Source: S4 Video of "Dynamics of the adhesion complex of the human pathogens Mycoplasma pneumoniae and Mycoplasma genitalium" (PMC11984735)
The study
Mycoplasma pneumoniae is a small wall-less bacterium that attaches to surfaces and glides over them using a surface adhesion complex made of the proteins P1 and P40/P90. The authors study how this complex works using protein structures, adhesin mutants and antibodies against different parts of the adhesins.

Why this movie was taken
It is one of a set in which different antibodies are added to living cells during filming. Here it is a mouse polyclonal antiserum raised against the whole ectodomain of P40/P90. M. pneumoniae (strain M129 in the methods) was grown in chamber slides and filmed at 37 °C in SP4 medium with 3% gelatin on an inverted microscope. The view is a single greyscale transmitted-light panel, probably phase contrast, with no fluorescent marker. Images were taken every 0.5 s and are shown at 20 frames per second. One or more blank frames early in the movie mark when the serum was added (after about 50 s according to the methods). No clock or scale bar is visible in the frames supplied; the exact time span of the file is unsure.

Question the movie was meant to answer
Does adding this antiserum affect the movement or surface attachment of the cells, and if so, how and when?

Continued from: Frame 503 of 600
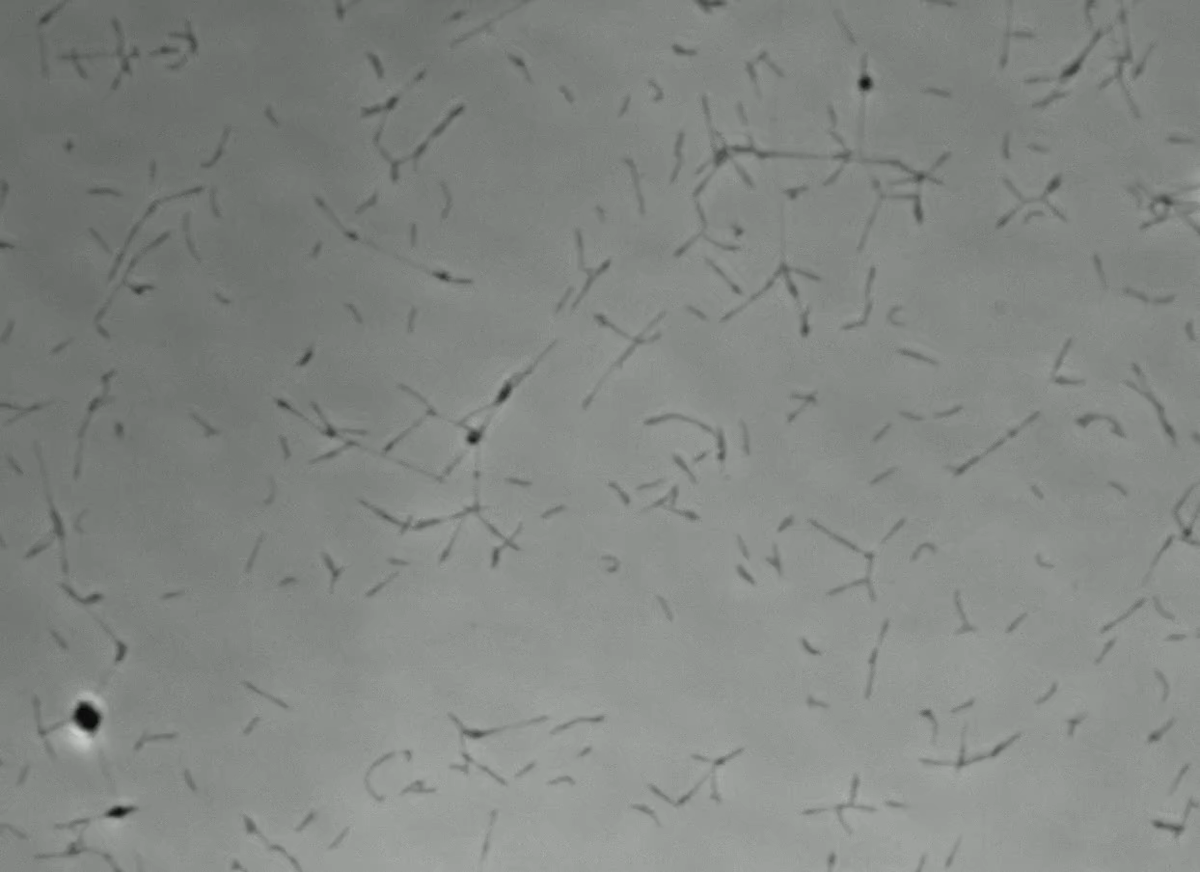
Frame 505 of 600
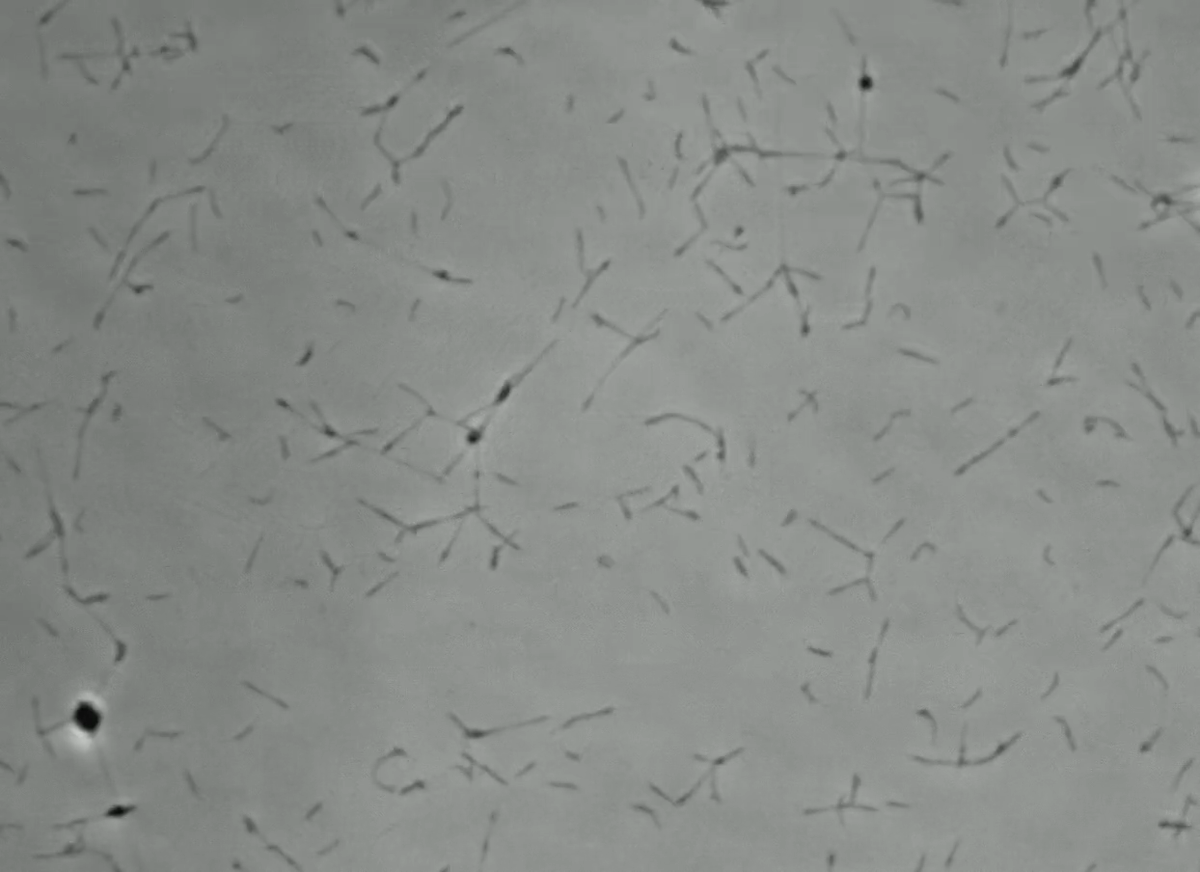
*M. pneumoniae* cells are still gliding steadily during this single second (nominal timing), each on its own heading, so their adhesion complexes keep binding and releasing. Just right of the central clump, one short rod advances toward the clump while its neighbour moves away from it, each by up to about half a cell length. Opposite movement so close together excludes flow or stage drift. Left of the clump, a small curved cell swings from upright to nearly horizontal with little net travel, probably pivoting around an attached pole, although its organelle cannot be resolved.

Below the clump, a short cell closes on the lower end of a C-shaped chain; this is an ordinary gliding encounter unless the contact later proves permanent. The upright rod, the Y-shaped pair and the long slanted rod between the two main clumps stay fixed. Mobility therefore remains mixed, with no sudden stall or detachment, and one second is too short to judge slowing.

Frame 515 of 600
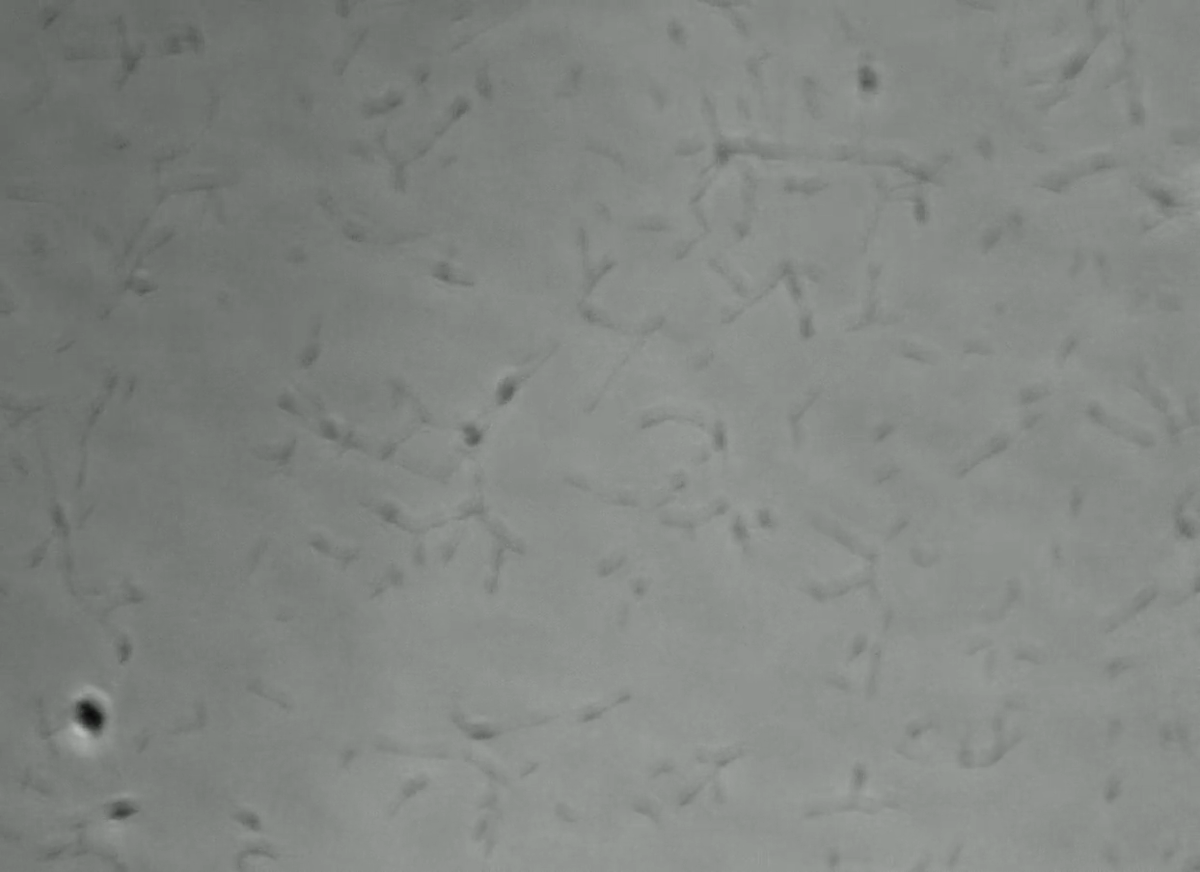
*M. pneumoniae* cells keep gliding through these 5 s (nominal timing), nearly four minutes after serum addition, so many adhesion complexes still bind and release. In the lower right, one free rod advances by about a cell length while turning from horizontal to upright; it can be followed into the blur, and the stationary chains around it rule out flow. Beside the Y-shaped group, a hook-shaped cell instead turns in place. It is probably circling tightly or pivoting about an attached pole, so lack of net travel need not mean that its complexes are locked.

Contacts still open: the bowl-shaped chain loses its left arm, and the X near the right edge loosens into a wavy row, so its rods were not rigidly crosslinked. The Y-shaped group and long diagonal chain hold still, probably through opposed attachments, though antibody locking remains possible. The sudden final fading is defocus, with the main groups in place, not detachment.

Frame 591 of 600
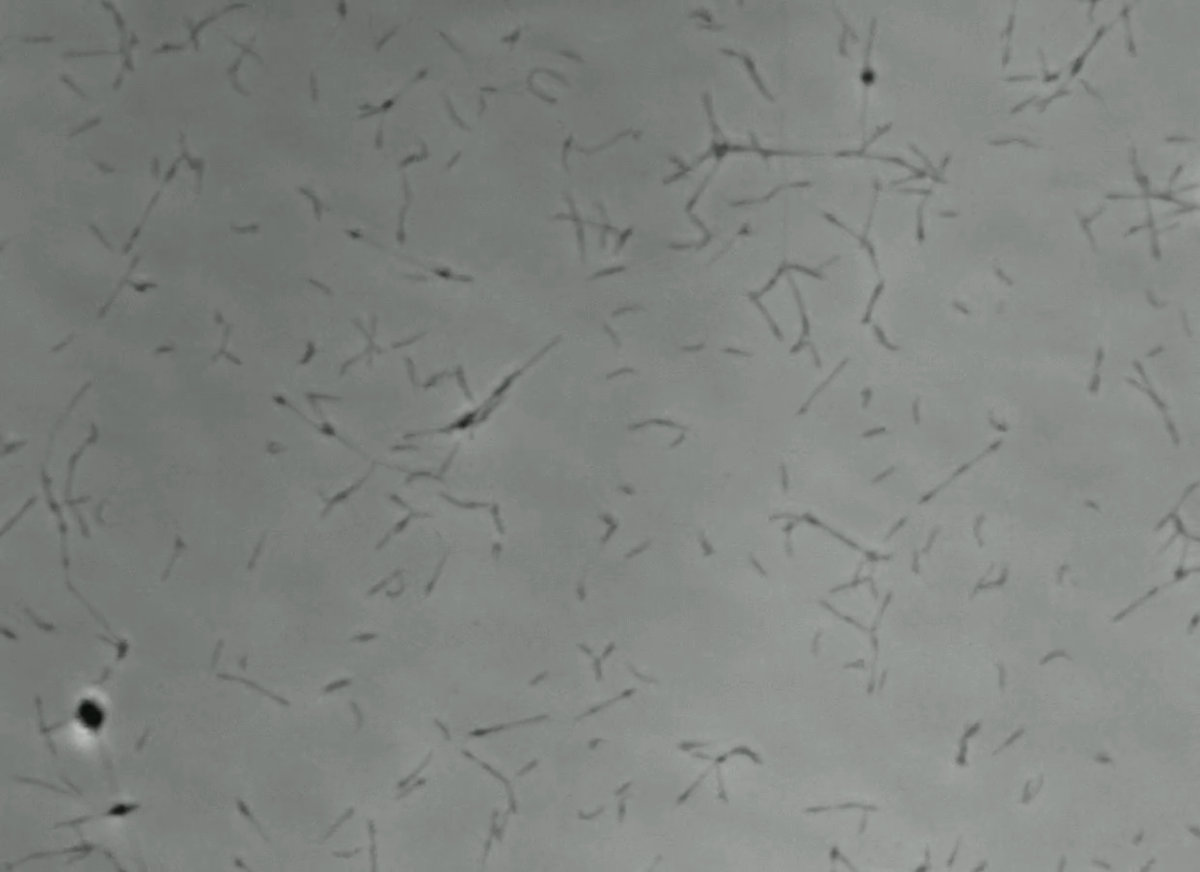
*M. pneumoniae* cells are still attached and gliding almost 38 s later (nominal timing), nearly four and a half minutes after serum addition. Adhesion complexes therefore still cycle in many cells. Despite the deep loss of focus shortly before this frame, rods return as numerous as before, so none of it was mass detachment.

The branched group between the central and upper-right clumps loosens, re-forms as a small star, and is replaced by crossed rods. The zigzag chain below the upper-right clump carries a long left arm for about 20 s, then loses it and folds into an open loop. The arched chain right of the central clump loses, gains and again loses members.

The central clump's second knot has not dispersed: it stretches into a bundle along the branch and gains neighbours. Crosslinking could help hold it, but its reshaping argues against rigid fixation. So close to the end, no population-wide stall, release or aggregation has appeared, and rods that can be followed since the last marked slow spell move as often and as fast as before serum. That does not show whether antibodies bound.

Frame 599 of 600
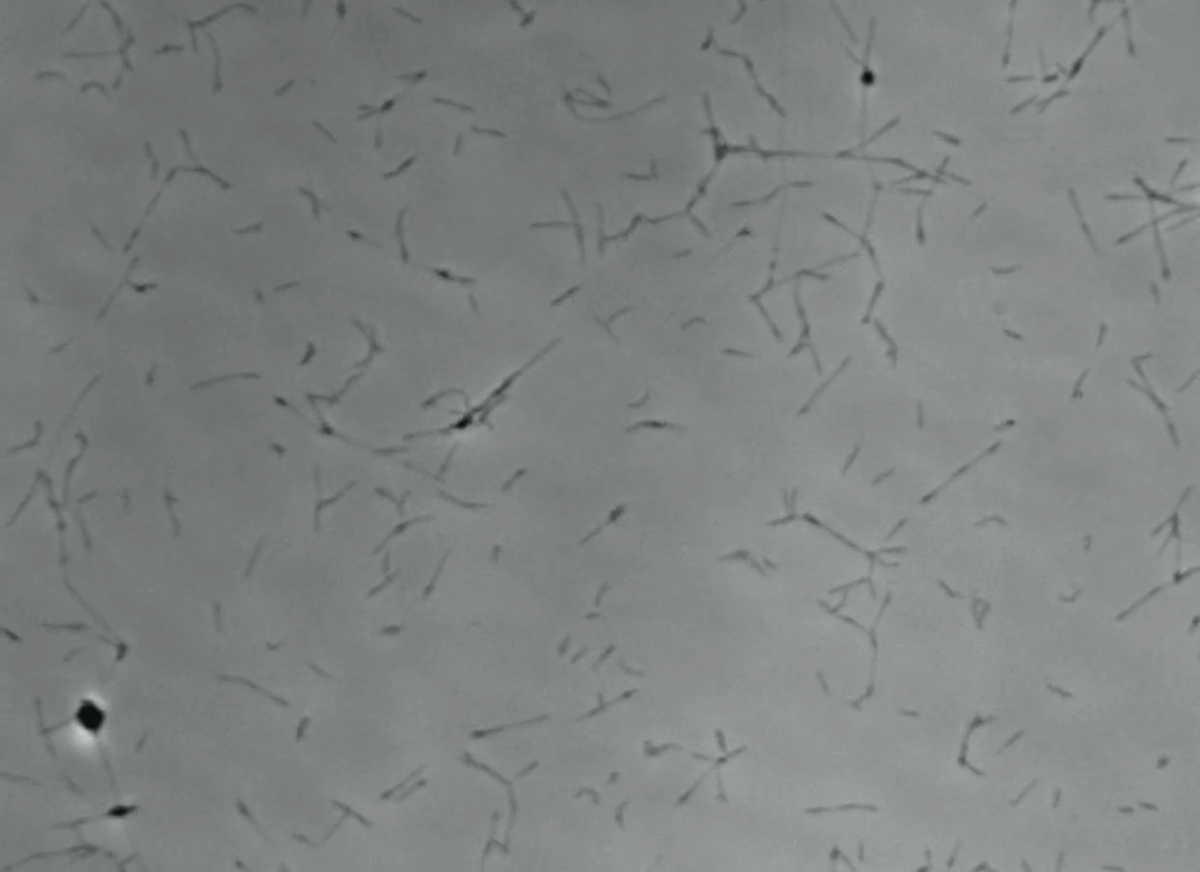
*M. pneumoniae* cells are still gliding in the last 4 s (nominal timing), about four and a half minutes after serum addition, so many adhesion complexes still bind and release. The lower tail of the upper-right clump opens from its loop. Within about 3 s, its end joins the crossed rods to the left in one continuous chain, probably as gliding cells meet end to end. Meanwhile, the bowl-shaped group near the lower edge becomes a star and the chain below the central clump breaks up, so contacts are still made and lost. The bundled second knot persists, which leaves local crosslinking possible.

By the end, this antiserum has produced no visible population-wide arrest, detachment or clumping: rods that can be followed still glide at about a third of a cell length per second, as before serum, and single cells are no fewer. The antibodies may bind sites that tolerate them, be too dilute, or leave enough P40/P90 free; without a binding label, these cannot be separated. A small rise in pausing would need a control serum to interpret.

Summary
*Mycoplasma pneumoniae* cells hold the chamber floor through P1–P40/P90 complexes, which from other work bind sialylated glycans at a site in P40/P90 (PMC7560827). Gliding needs repeated binding and release, so a lasting block could detach cells or lock them in place. At nominal timing (0.5 s per frame, about 300 s), about half of the rods that could be followed were gliding before serum, at roughly a third of a cell length per second, while multicellular groups mostly held position. Blank frames 58–62, at about 30 s, mark the addition. The methods give 50 s, so the true frame interval may be longer and all times here are nominal.

Afterwards rods returned in focus and kept changing place and heading to the end. Chains gained and lost members within seconds, probably as gliding cells met and left. The main anchored groups persisted, although the central clump reshaped and gained a bundled second knot after about 210 s. Some cells paused or stayed fixed among moving neighbours, as they had before serum. Repeated fading was defocus, not detachment.

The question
The movie answers this largely in the negative: within about four and a half minutes of addition, this antiserum caused no arrest, detachment or clumping of the population. In sharp stretches 54% of tracked rods moved before serum and 43–60% in intervals after it (51% in the last), and the moving ones kept the same speed throughout. Counts of single cells did not fall (about 226 per sharp frame before, 252 at the end), and large groups became fewer rather than more numerous. The companion movie with antiserum against the P1 ectodomain, measured in the same way, shows that a block would have been seen: there the moving share fell from 56% to 18% and the speed of moving cells more than halved, although its field changed at the addition.

A small rise in pausing (43% moving in frames 417–485), a small detached fraction or a later effect remains possible. Focus is unstable and there is no control serum movie. Nor does the movie show that antibody bound, so a tolerated antibody cannot be separated from an inadequate dose.

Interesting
1. One short rod left of the central clump comes to rest by frame 75, about 7 s after serum, and stays almost fixed to frame 599 while neighbours move. It may be non-motile, strongly attached or antibody-locked. In other work about a fifth of attached M129 cells do not glide even without antibody (PMC8498583). The stall is fairly certain, its cause unknown. Track cells before and after serum, then label antibody and P40/P90.

2. A rod linked to the dense-bodied clump by a thin strand, and the long crosslink of the upper-right clump, recur across the sharp views while free rods come and go. Incomplete division, trailing cell filaments or opposed pulling could make a stable framework. Persistence of the groups is fairly certain; identity of their members is not. Sparse membrane labelling and electron microscopy could test this.

3. The central clump's second knot stretches into a bundle and gains neighbours (frames 485–599). Cells may collect at obstacles, or local crosslinking may retain them. Confidence in the growth is moderate and in the cause low. Compare residence times in control serum, immune serum and monovalent Fab fragments, which cannot crosslink cells.

